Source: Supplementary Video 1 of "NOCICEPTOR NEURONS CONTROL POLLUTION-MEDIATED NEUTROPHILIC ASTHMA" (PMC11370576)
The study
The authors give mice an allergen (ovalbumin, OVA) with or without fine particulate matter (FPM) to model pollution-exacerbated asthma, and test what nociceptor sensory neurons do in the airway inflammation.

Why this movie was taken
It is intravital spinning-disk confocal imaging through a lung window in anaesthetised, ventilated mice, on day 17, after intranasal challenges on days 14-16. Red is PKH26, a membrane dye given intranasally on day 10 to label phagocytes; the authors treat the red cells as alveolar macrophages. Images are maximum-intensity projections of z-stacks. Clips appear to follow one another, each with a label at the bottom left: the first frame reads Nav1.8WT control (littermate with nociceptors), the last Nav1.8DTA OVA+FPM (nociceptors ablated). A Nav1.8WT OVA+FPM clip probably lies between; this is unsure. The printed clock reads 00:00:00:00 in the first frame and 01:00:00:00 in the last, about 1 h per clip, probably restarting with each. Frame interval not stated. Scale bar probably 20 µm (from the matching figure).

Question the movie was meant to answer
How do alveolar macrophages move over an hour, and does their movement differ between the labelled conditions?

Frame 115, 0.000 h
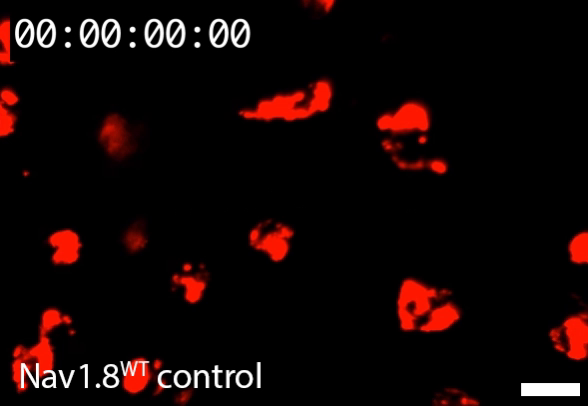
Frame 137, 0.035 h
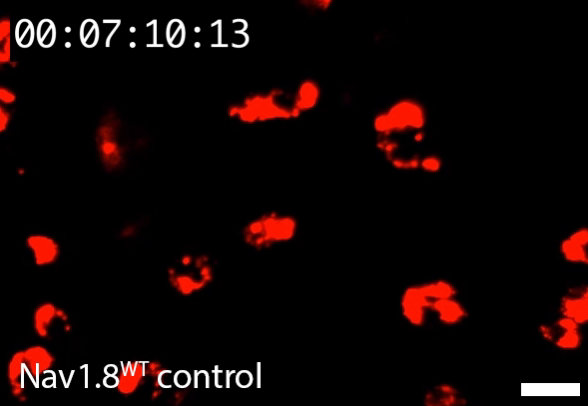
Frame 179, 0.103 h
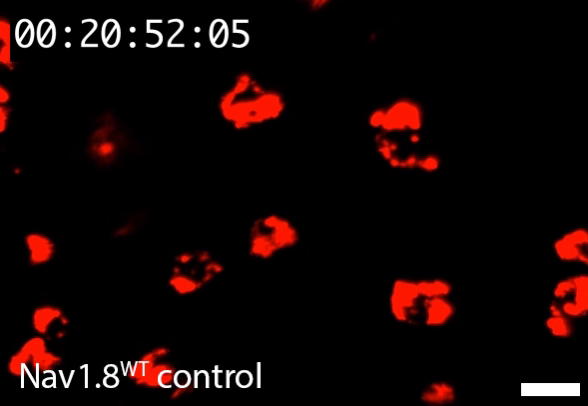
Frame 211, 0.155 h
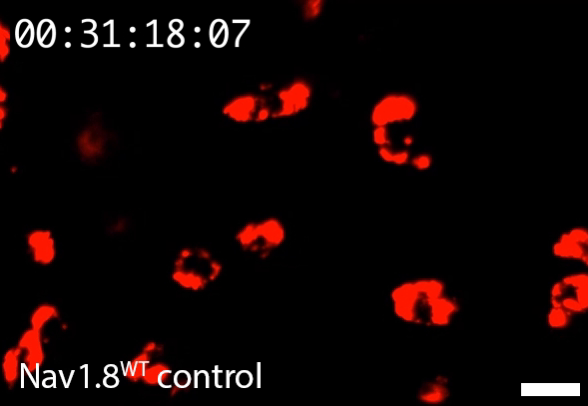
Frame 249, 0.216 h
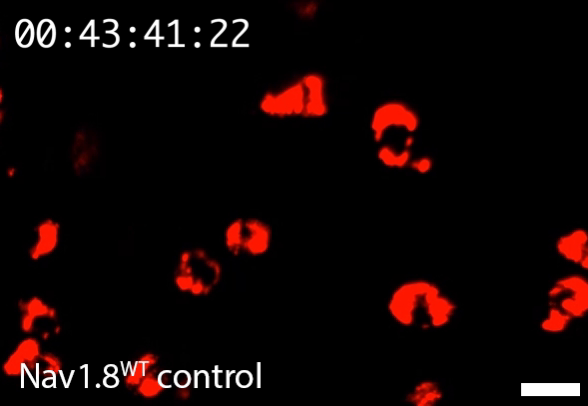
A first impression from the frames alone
One control macrophage shuttles along a single line, reversing twice at about 20-minute intervals. Seen: the cell travels away from the vacuolated neighbour until about 23 min, back toward it until about 41-44 min, then away again, with body-centre legs of about 15, 18 and 14 µm. It alternately stretches to about 30 µm and shortens to about 21-23 µm, and the ends move in turn. Neighbours stay nearly still, so drift does not explain it. Established: migrating cells can reverse by swapping protrusive and contractile ends. Inference: the similar leg lengths and durations suggest either an internal polarity oscillator or confinement between two boundaries, such as septal edges. Net gain is small despite the longest path in the field, which would suit repeated cleaning of one patch of wall. Three legs are too few to call it periodic.

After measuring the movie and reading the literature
One lung macrophage crawls back and forth
During one hour in a control mouse lung, one dye-labelled macrophage (1 of 14 cells that could be tracked) crawled about 15 µm one way along a line, about 20 µm back and about 13 µm away again, but two turns in one cell cannot show whether a wall, an internal rhythm or chance caused them.

One PKH26-labelled phagocyte in the control lung, taken by the authors as an alveolar macrophage, really does move back and forth. It is 1 of 14 tracked cells, and nothing here can be said about other cells, treatment or nociceptors. Why it turns cannot be tested: no wall, actin or depth information exists in the file.

What is seen. After removing the common motion of six other tracks its centre goes 15.0 µm one way, 20.0 µm back and 12.7 µm away again, turning at about 23.5 and 41.5 min, almost entirely on one axis. Four thresholds and nine drift corrections keep both turns; leg lengths change by a few micrometres. Its path is 49 µm and its net gain 7.8 µm. None of the 13 other tracks makes three long legs, though 3 reverse once by about 5-6 µm, and 2 of the 13 are flawed.

The movement looks like crawling with a change of front. The cell shortens from 31 to 20 µm before the first turn, stretches to 29 µm on the way back and is short again at the second. On legs 2 and 3 the new leading end advances well before the trailing end. At the lowest threshold it is one object in every frame, but at higher ones it splits in up to 18 of 93, so two cells are unlikely rather than excluded.

What is inferred. The first reader offered an oscillator or confinement because legs and durations are similar. But the first and last legs are cut off by the clip, leaving one complete interval of about 18 min. Confinement has some support at the first turn, where the front nearly stops as the rear closes in, as at the ends of adhesive lanes (PMC7153896). The second turn goes against it: the front is still moving at about 1.1 µm/min, the centre overshoots its start by 3-8 µm, and the apparent match of the right end depends on drift correction. Chance reversal is about as likely. Wall-cleaning is speculation.

The paper's text gives net displacement only, while Fig. 4D-E plots doubled-back tracks. Alveolar macrophages crawling at similar speed with seemingly random direction are known (PMC12594175), and lung monocytes that go backwards and forwards are described (PMC4521583). What is left is one tidy in vivo example of known behaviour, and a reminder that net displacement can hide surveillance. Long 3D recordings with labelled walls would decide.

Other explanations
1. Chance reversals of ordinary crawling on a linear surface: about 0.45. AM paths elsewhere look randomly oriented at about 0.5-1 µm/min (PMC12594175), close to the speeds here. For: 1 selected cell of 14. Against: 99% linearity. A uniform-turn null gives three intervals within a 1.3 ratio in 1.5% of draws, which goes against pure chance, but two intervals are censored and the cell was picked afterwards.
2. Internal polarity oscillator: about 0.1. For: similar observed durations. Against: one complete interval; no other track of 13 cycles.
3. Two cells moving alternately: about 0.07. For: two lobes; splits at thresholds 15-50. Against: connected at threshold 8 in 93 of 93 frames (blur could fake this) and lobes that fuse and part.
4. Drift or ventilation: below 0.03. All nine drift choices keep both turns.
5. Travel over a curved wall or in depth: not separable in a maximum projection.
6. Repeated cleaning of one patch: untestable, as no target is labelled.

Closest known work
Nearest opened: PMC7153896: breast cancer cells on short adhesive microlanes move pole to pole; at an end the front stops, the cell compacts as the rear continues, then re-extends the other way. Same: linear back-and-forth with compaction. Differs: imposed boundaries in vitro, other cell type, reversal of about 100 min, many cycles.
PMC12594175 (opened): PKH26-labelled AMs crawl in live mouse alveoli at about 0.5-1 µm/min, apparently randomly oriented; it cites Neupane et al., Cell 2020 (not opened). Same cell, dye and speed; no shuttling in the passages read.
PMC4521583 (opened): in explanted lung, small monocytes go backwards and forwards between alveoli; AMs survey slowly (2 µm/min).
PMC12757058 (opened): macrophages on hexagonal networks with competing protrusions; branched, in vitro.
Abstract only: PMC8595366 (reversal of neutrophil-like cells in channels), PMC10014943 (polarity oscillation model).
Left as new: one in vivo example of a macrophage in alveolar lung retracing a line twice.

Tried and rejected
Drift as cause: rejected, nine corrections keep both turns. Threshold and saturation: four thresholds agree. Two cells: unlikely, but splits at thresholds 15-50 count against certainty. Rhythm: untestable with one complete interval. Contact with the neighbour at turn 2: gap about 15 µm. My first draft said 'ends move in turn' was weak in leg 2; the half-travel test shows the front leading in legs 2 and 3, so that is withdrawn. A fixed right limit: weakened, since it depends on drift choice.

